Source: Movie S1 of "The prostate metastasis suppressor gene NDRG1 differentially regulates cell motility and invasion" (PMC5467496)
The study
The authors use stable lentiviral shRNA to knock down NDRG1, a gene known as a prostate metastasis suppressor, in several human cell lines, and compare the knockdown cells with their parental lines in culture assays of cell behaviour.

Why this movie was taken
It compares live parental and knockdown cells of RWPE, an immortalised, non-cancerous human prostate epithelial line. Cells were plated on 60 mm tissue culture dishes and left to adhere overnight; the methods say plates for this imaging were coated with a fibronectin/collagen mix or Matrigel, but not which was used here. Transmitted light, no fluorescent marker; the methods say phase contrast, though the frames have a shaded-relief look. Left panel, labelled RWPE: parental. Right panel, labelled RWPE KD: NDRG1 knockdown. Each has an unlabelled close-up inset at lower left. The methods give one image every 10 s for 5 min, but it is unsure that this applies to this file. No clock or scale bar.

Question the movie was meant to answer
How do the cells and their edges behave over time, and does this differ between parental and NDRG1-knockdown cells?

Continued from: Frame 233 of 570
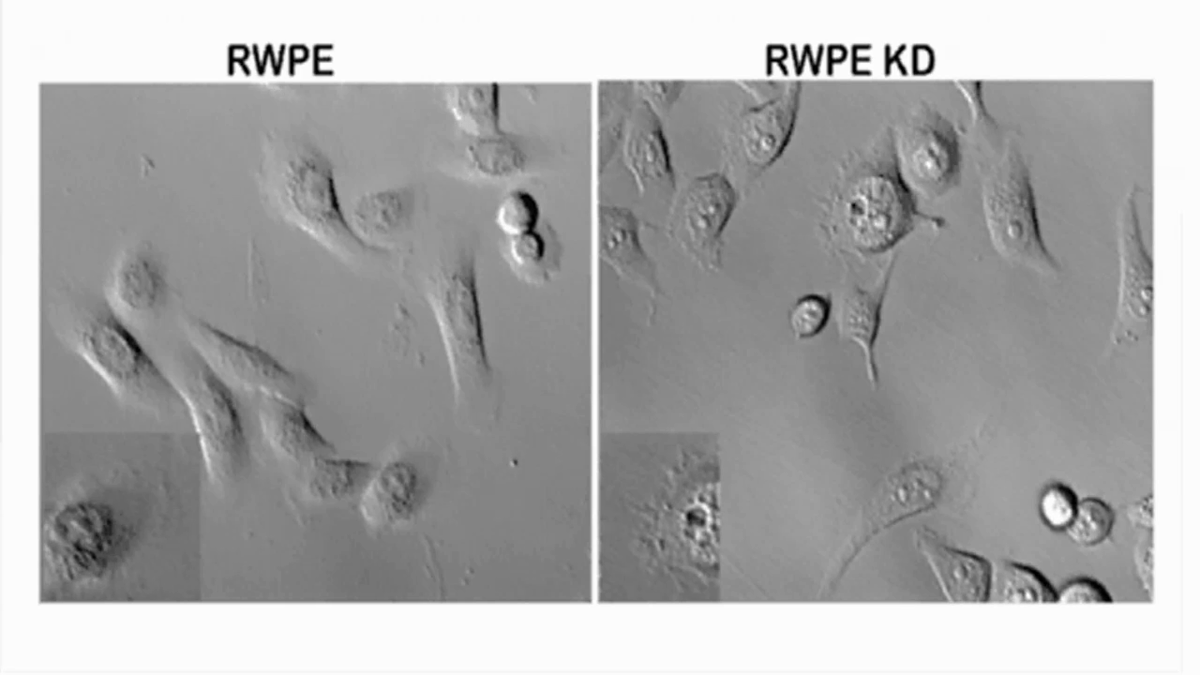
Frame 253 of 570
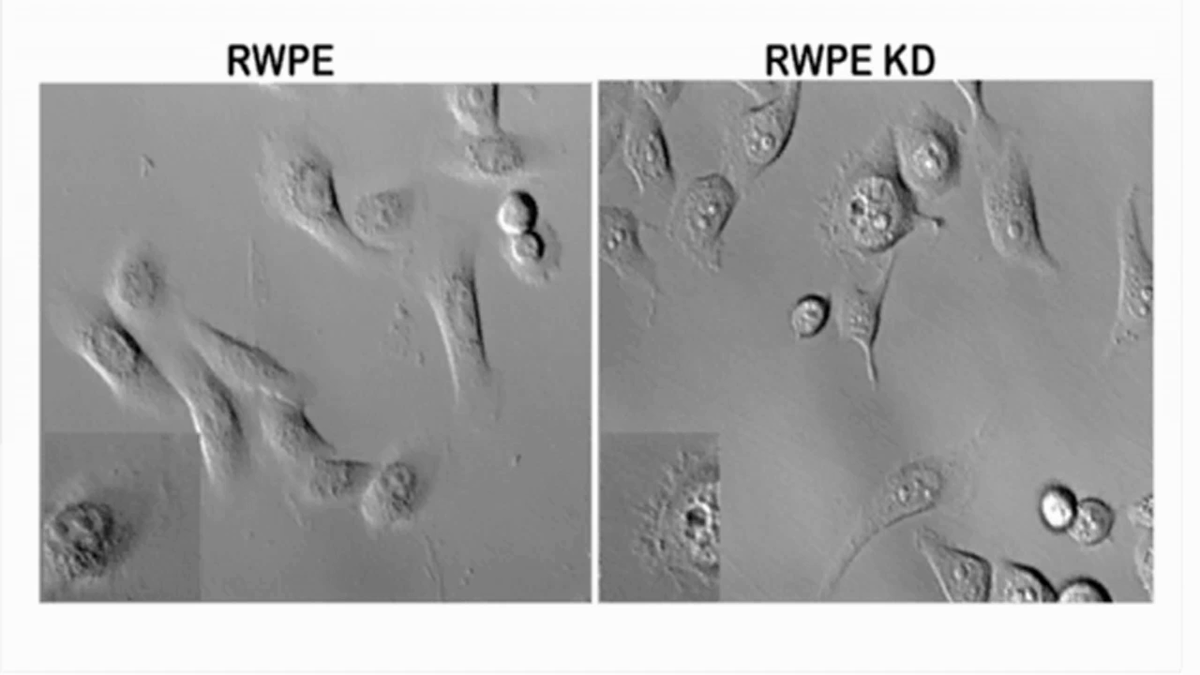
Both populations hold their body positions over this short interval, apart from slow movements already under way. The vacuolated knockdown cell keeps its round, rimmed vacuole and the neighbours around it.

The enlarged view shows that cell's fringe more clearly, with finger-like projections outside a thin, curved ridge that has become distinct near the lamella's rim. The ridge may be the edge of the lamella folding upward as a small ruffle, with filopodia or retraction fibres beyond it. Image sharpness also fluctuates here, so its exact moment of appearance is uncertain.

The knockdown pair's refractile cell slips back a little further along its partner, which makes its movement a rocking rather than a one-way crawl. The parental rounded pair keeps its arrangement. The small knockdown cell's tail and the parental skirts stay put, and the bare strip beside the outermost parental cell remains, too little change to compare edge dynamics.

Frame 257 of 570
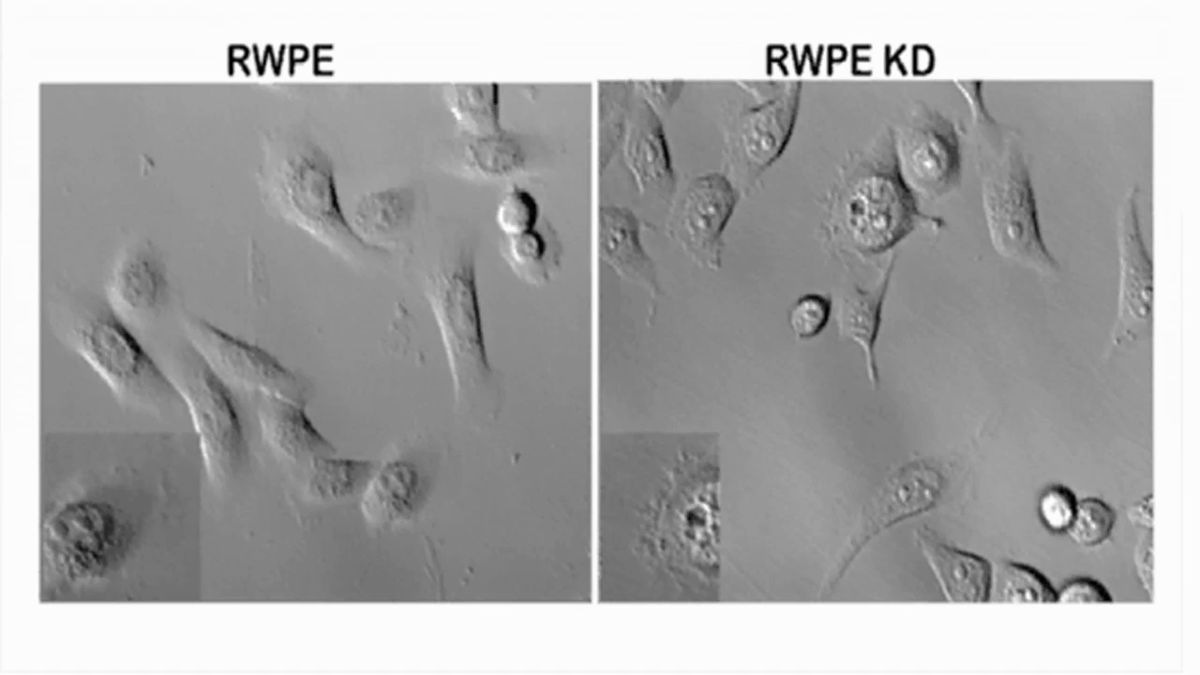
The refractile parental cell pushes out a new bulge: its outline is smooth at the start, and within these few frames a small, blunt cap rises from the side facing away from its fringed partner. A protrusion that appears this abruptly on a rounded cell is probably a bleb, membrane lifted from the actin cortex by internal pressure that myosin II generates. Actin-driven protrusions usually grow more gradually, although a bump rolling into view cannot be excluded. An image refresh sharpens the cap partway through, but its first sign comes before the refresh, and the rest of the cell keeps its shape.

The spread cells do not visibly move over so short a time. The parental spindle cell still meets its neighbour along the same bright seam, and the knockdown fringe, knobbed process, anchored tail and vacuoles persist.

The parental ring of granules around one nucleus, with a smooth, thin skirt beyond, is compatible with a spread, attached cell: thin actin-rich lamellae usually exclude large organelles. The active surface here belongs to a loosely held parental cell, so it says nothing about an effect of NDRG1 loss on spread-cell edges.

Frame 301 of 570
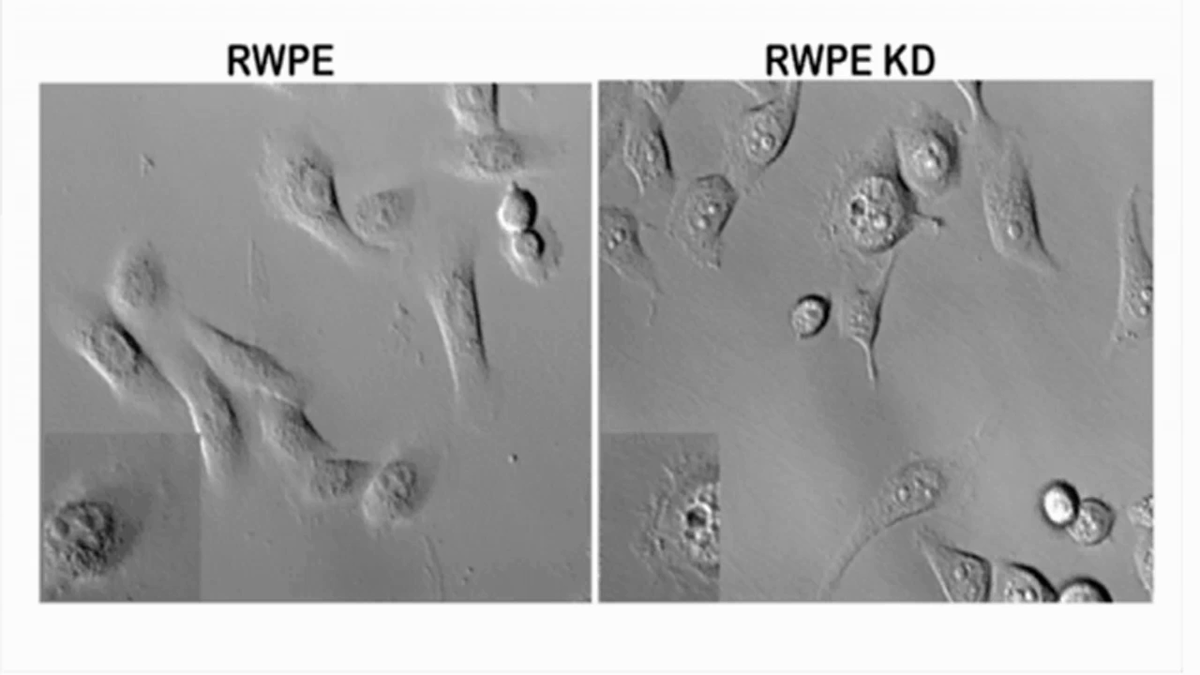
The refractile parental cell keeps its blunt cap throughout this interval, so the bulge is stable for now. In other rounded cells a bleb that has stopped expanding is held while a new actin cortex assembles beneath it, before contraction draws it back. Daughter cells finishing division and dying cells both bleb, so the cause stays open.

The knockdown pair's refractile member pauses and then moves again in its first direction, by more than a tenth of its diameter late in the interval, reversing its earlier slip. Alternating motion like this fits a weakly anchored cell rocking on its partner.

The outermost parental cell continues to leave its neighbour, and the bare strip between them widens. Other parental bodies also creep relative to the dish marks. In the vacuolated knockdown cell the vacuoles and knobbed process stay in place, while the curved ridge near the rim of its lamella becomes longer and sharper, as a small ruffle might. Spread parental cells thus move their bodies more, whereas this knockdown cell mainly reshapes its margin; one field of each cannot tie that to NDRG1.

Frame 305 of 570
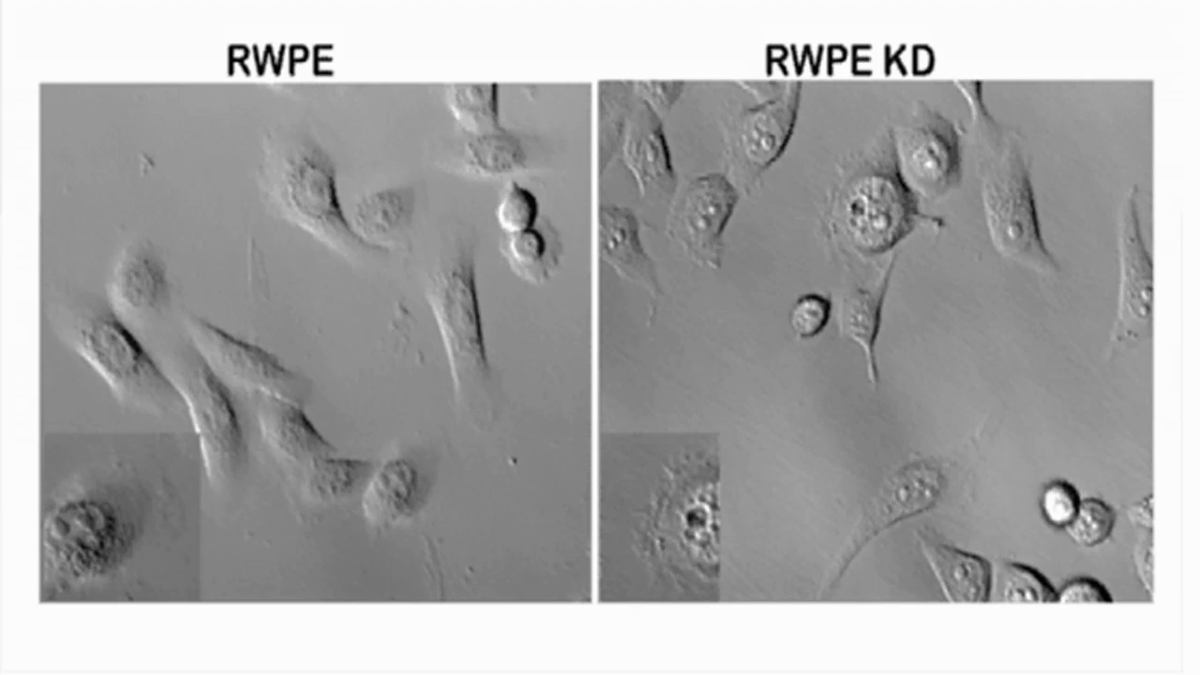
Neither population visibly moves or changes shape over these few frames. The refractile parental cell keeps its blunt cap at the same size. Because the cap appeared abruptly, a bleb awaiting retraction remains the best reading, and so brief a persistence does not test it. The knockdown pair, vacuoles, fringe and anchored tail also hold.

As the image sharpens across cells and dish alike, the parental spindle cell's thin sheet is again distinct beside its neighbour, with the same blunt outline. Its earlier fading was therefore probably loss of image detail rather than withdrawal, and the sheet seems to have stayed spread, probably held by matrix adhesions and perhaps limited by contact with its neighbour. That points to a fairly stable parental edge at this site so far, but without a comparable knockdown contact it does not show an effect of NDRG1 loss.

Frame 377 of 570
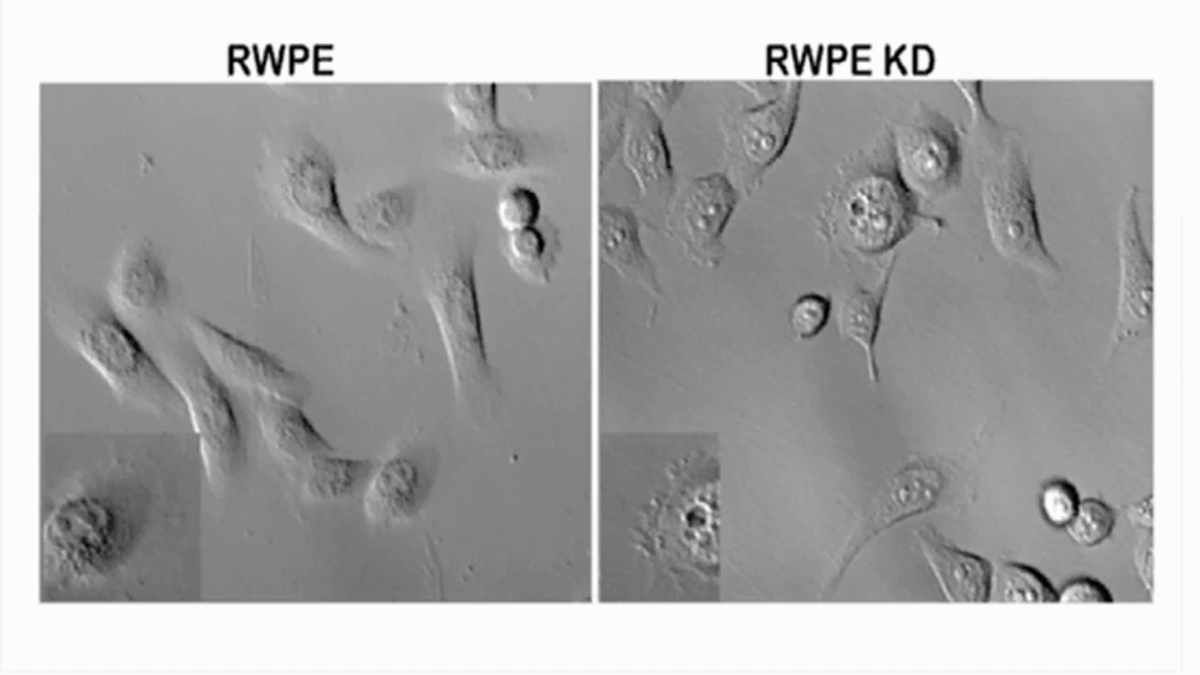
The refractile parental cell loses its blunt cap late in this interval: the cap dwindles to a nub and then disappears, while the cell stays in contact with its fringed partner. Having emerged abruptly, persisted and shrunk back, it behaves like a bleb. In other cells retraction takes about 1-2 min as a new actin cortex contracts (PMC4632591), but the frame timing here is too uncertain to compare. The cell's shading also changes, so some rolling may contribute.

The vacuolated knockdown cell remodels its fringe again. The curved ridge breaks up, and a cluster of short, bristle-like projections becomes prominent on another part of the margin. The vacuoles and knobbed process hold, so these changes belong to the edge rather than to movement or focus of the cell. Repeated protrusion and loss without advance would fit adhesions that fail to mature or a cell lacking one dominant front, though both are guesses.

The outermost parental cell moves further from its neighbour, its skirt still leading and its rear drawing in. The small knockdown cell's tail holds and the rounded knockdown pair barely moves. The contrast between parental creep and knockdown fringe turnover is suggestive but rests on few cells.

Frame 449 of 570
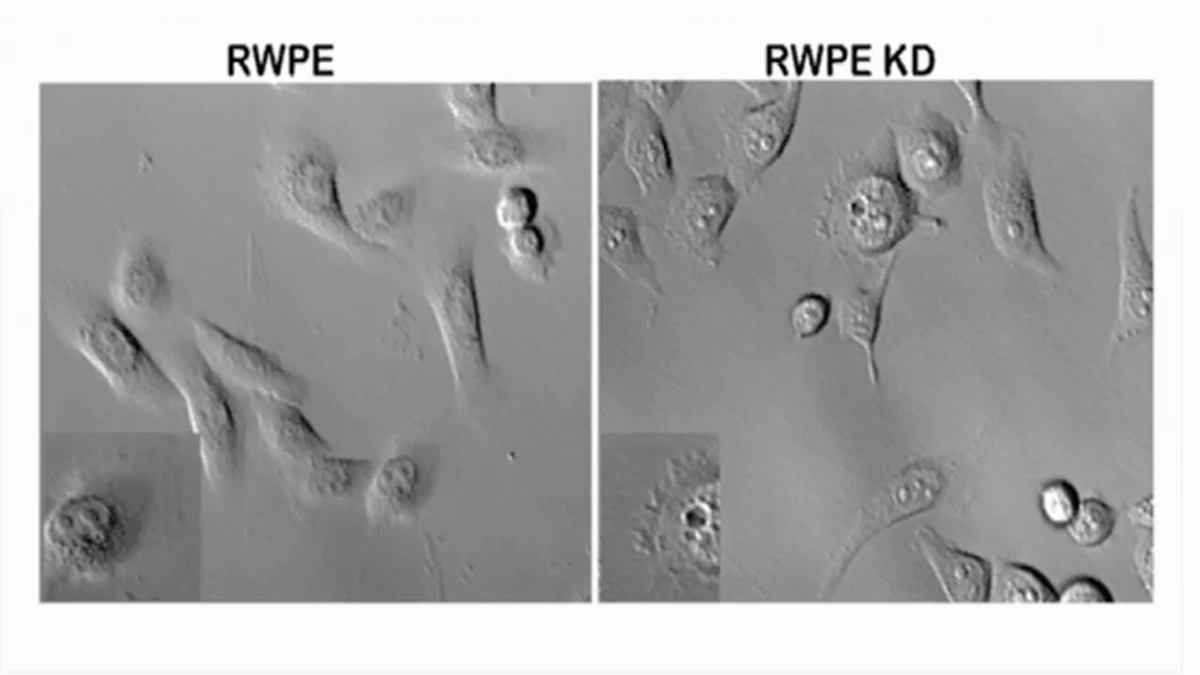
The parental cells keep migrating slowly. In both views, the outermost cell's granular central body shifts toward its thin skirt while its rear edge follows, so the organelles inside are carried along with the whole cell as well as jostled. The spindle cell begins to draw in the narrow end that lies away from its neighbour, and a small bump rises on its free side, probably local contraction and ruffling. Its seam with the neighbour holds.

The refractile parental cell becomes lumpy, with several shallow lobes on its lit side. This could be renewed cortical contraction with small blebs, although rolling would also change its shading.

The vacuolated knockdown cell still renews its margin in place. The bristle-like cluster persists, and a second group of spikes thickens farther along the fringe, with no clear net extension; the vacuole stays round and rimmed, and the knobbed process and the small cell's tail hold. In colorectal cancer cells, NDRG1 loss activates CDC42 and promotes filopodia (PMC8120473), so a spiky, active edge would be in keeping with knockdown. One cell cannot show that this is the cause.

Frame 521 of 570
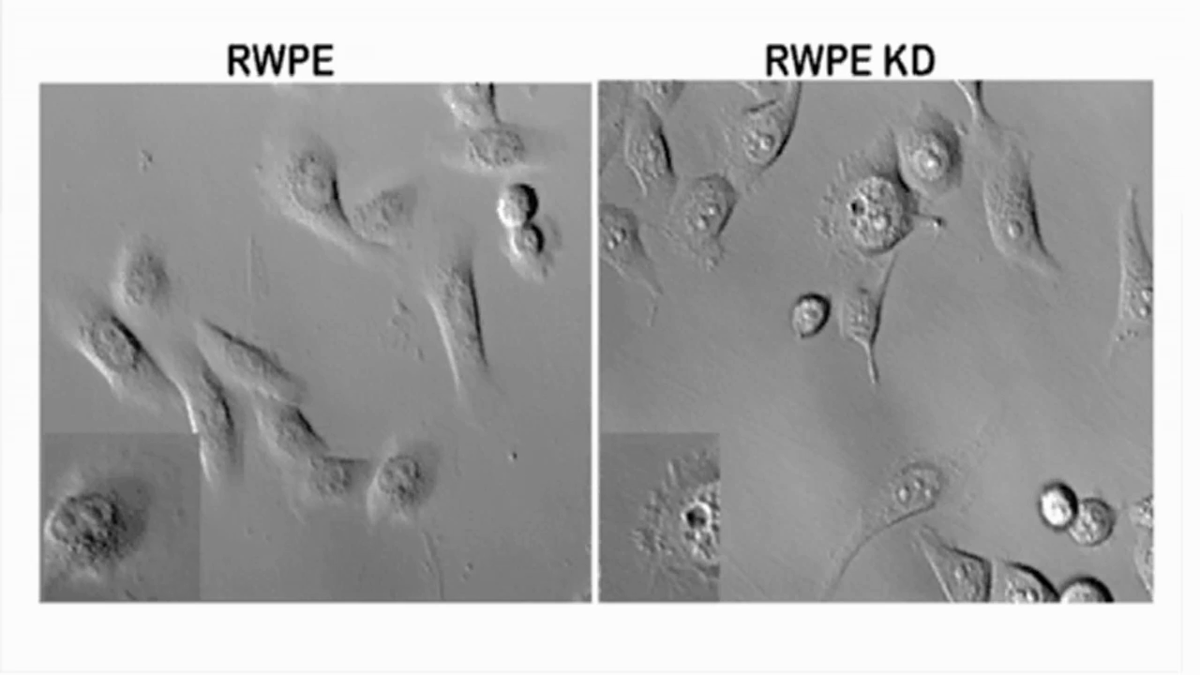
The vacuolated knockdown cell goes on reshaping its fringe around a fixed body. A single spike at one end of the fringe lengthens, while the bristle-like cluster becomes more crowded and less clearly fingered. The dark vacuole stays round and rimmed and the knobbed process holds, so individual projections are turning over while the margin as a whole gains no clear ground. Actin filaments are probably assembling and disassembling there without the adhesion and traction needed to pull the cell forward.

The parental cells do the reverse, moving their bodies with few visible changes in their smooth margins. The outermost cell creeps further from its neighbour, carrying its nucleus-centred organelles toward its skirt. The spindle cell's narrow end stays drawn in and its broad sheet is pulled back slightly beside the neighbour, suggesting that myosin-driven shortening now exceeds protrusion there.

The refractile parental cell stays uneven without a distinct new bulge. The knockdown pair's refractile cell slips back along its partner by a small fraction of its diameter, and the small knockdown cell's tail holds. A difference between populations is suggested, but not proven, by so few cells.

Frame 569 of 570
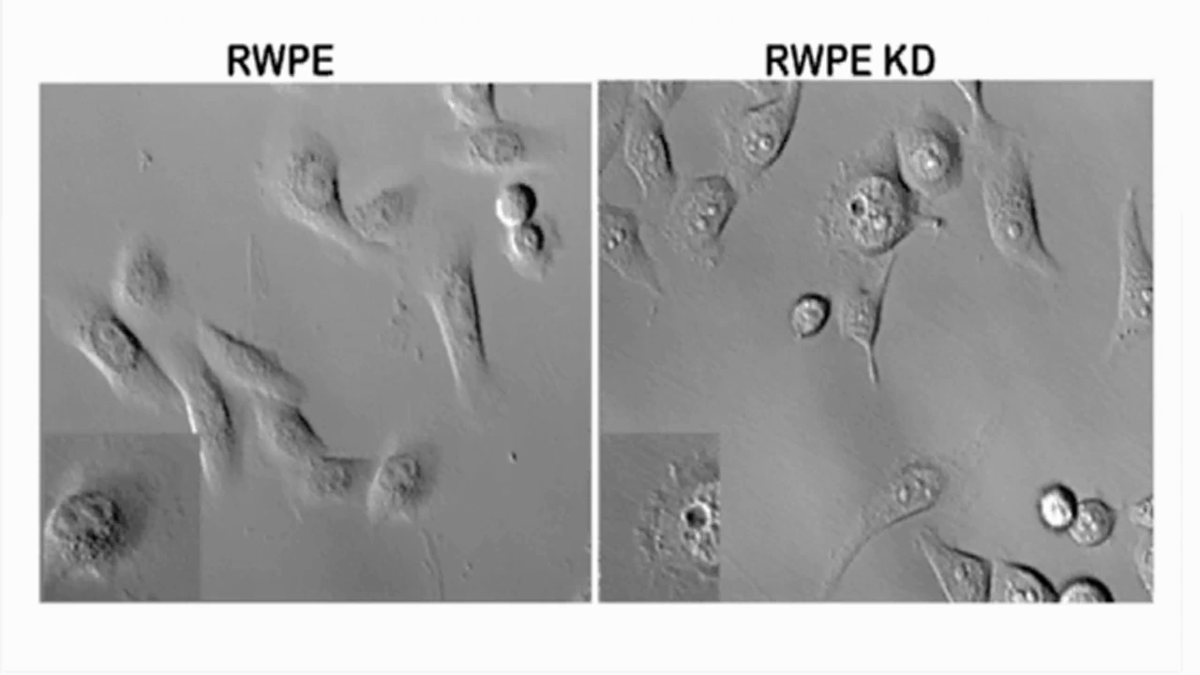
The cells end the movie with parental bodies still creeping and the knockdown fringe still changing in place. The outermost parental cell now lies clearly apart from its neighbour, with a broad strip of dish between their bodies and only their nearest corners close. Its skirt leads, its rear has rounded, and granules travel with the central body. The spindle cell's narrow end is further drawn in, although its seam with its neighbour holds. These are the signs of slow migration: protrusion or spreading held at one side and rear retraction, probably by myosin II, at the other.

In the vacuolated knockdown cell, the bristle-like cluster subsides, one long spike remains and a ridge again marks the rim of the lamella. Its vacuole, knobbed process and body have stayed in place, as has the small knockdown cell's tail. The refractile cell of the knockdown pair slips back a little more; neither rounded pair separates or respreads.

The lasting contrast is between smooth-edged parental cells that move and a fringed knockdown cell that remodels its margin without advancing. NDRG1 loss could alter actin organisation or adhesion to produce this, but other knockdown cells have smoother edges and each line is shown in one field, so the movie suggests rather than establishes different edge dynamics.

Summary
Attached epithelial cells move by pushing out actin-rich lamellae, gripping the matrix through integrins and pulling the body forward with myosin II; these molecules are known from other work, not seen here. The whole parental field drifts, debris included, but most spread parental cells also creep relative to the debris, by roughly a tenth to a third of a central-body width. The outermost cell of the central group moves furthest, toward its thin skirt; its rear corner draws in and a gap opens from its neighbour, visible by frame 233 and broad by frame 569. The spindle cell's narrow end withdraws between frames 377 and 569. Spread knockdown bodies measured over the same stretch shift by only about a twentieth of a body width. Yet the vacuolated knockdown cell's fringe is continually rebuilt: fingers lengthen around frame 207, a ridge forms by frame 301, bristles by frame 377 and a long spike by frame 521, while its vacuoles and knobbed process stay put. The knockdown refractile cell rocks back and forth on its partner. The picture changes about every second frame, which does not fit 31 images, so real elapsed time and speeds are unknown.

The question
The movie answers this partly. Parental cells mostly keep smooth skirts and creep, with rear withdrawal and one contact lost along most of its length. Knockdown cells hold position, and at least one turns over finger-like and ruffle-like protrusions without net advance; a second, polygonal knockdown cell also changes the shape of its free edge. A rounded parental cell has a fringe too, but its pattern is more persistent. This suggests more migration in the parental field and more unproductive edge remodelling in the knockdown. It does not establish an effect of NDRG1: there is one field per line, cell shapes vary, and low-contrast ruffling of the parental skirts would be missed.

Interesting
The knockdown edge is active without moving the cell. In a companion movie of the same study, with labelled actin in HEK293 cells, the knockdown cell likewise keeps its place with a jagged, changing margin while the parental cell polarises and shifts. NDRG1 loss activates CDC42 and promotes filopodia in colorectal cancer cells (PMC8120473), so unstable protrusion or poor front-rear polarity is possible; a metastasis suppressor might be expected to slow cells, not its loss. I am fairly sure of the movements and unsure of the cause. Tracking many cells for hours, with adhesion markers and NDRG1 re-expression, would test it.

A loosely held parental cell blebs. A small bulge grows by frame 63 and is gone by frame 111; a second cap rises abruptly between frames 253 and 257 and is gone by frame 377. Growth and loss favour blebs, though rolling could contribute. Membrane and actin markers at known frame times, with and without blebbistatin, would confirm it.

The knockdown refractile cell slides along its partner mainly between frames 65 and 161, then partly reverses, advances again and slips back. It is probably rocking on weak adhesions, but it could be a recent daughter cell. My confidence in the cause is low; following the pair until it spreads or divides would tell.

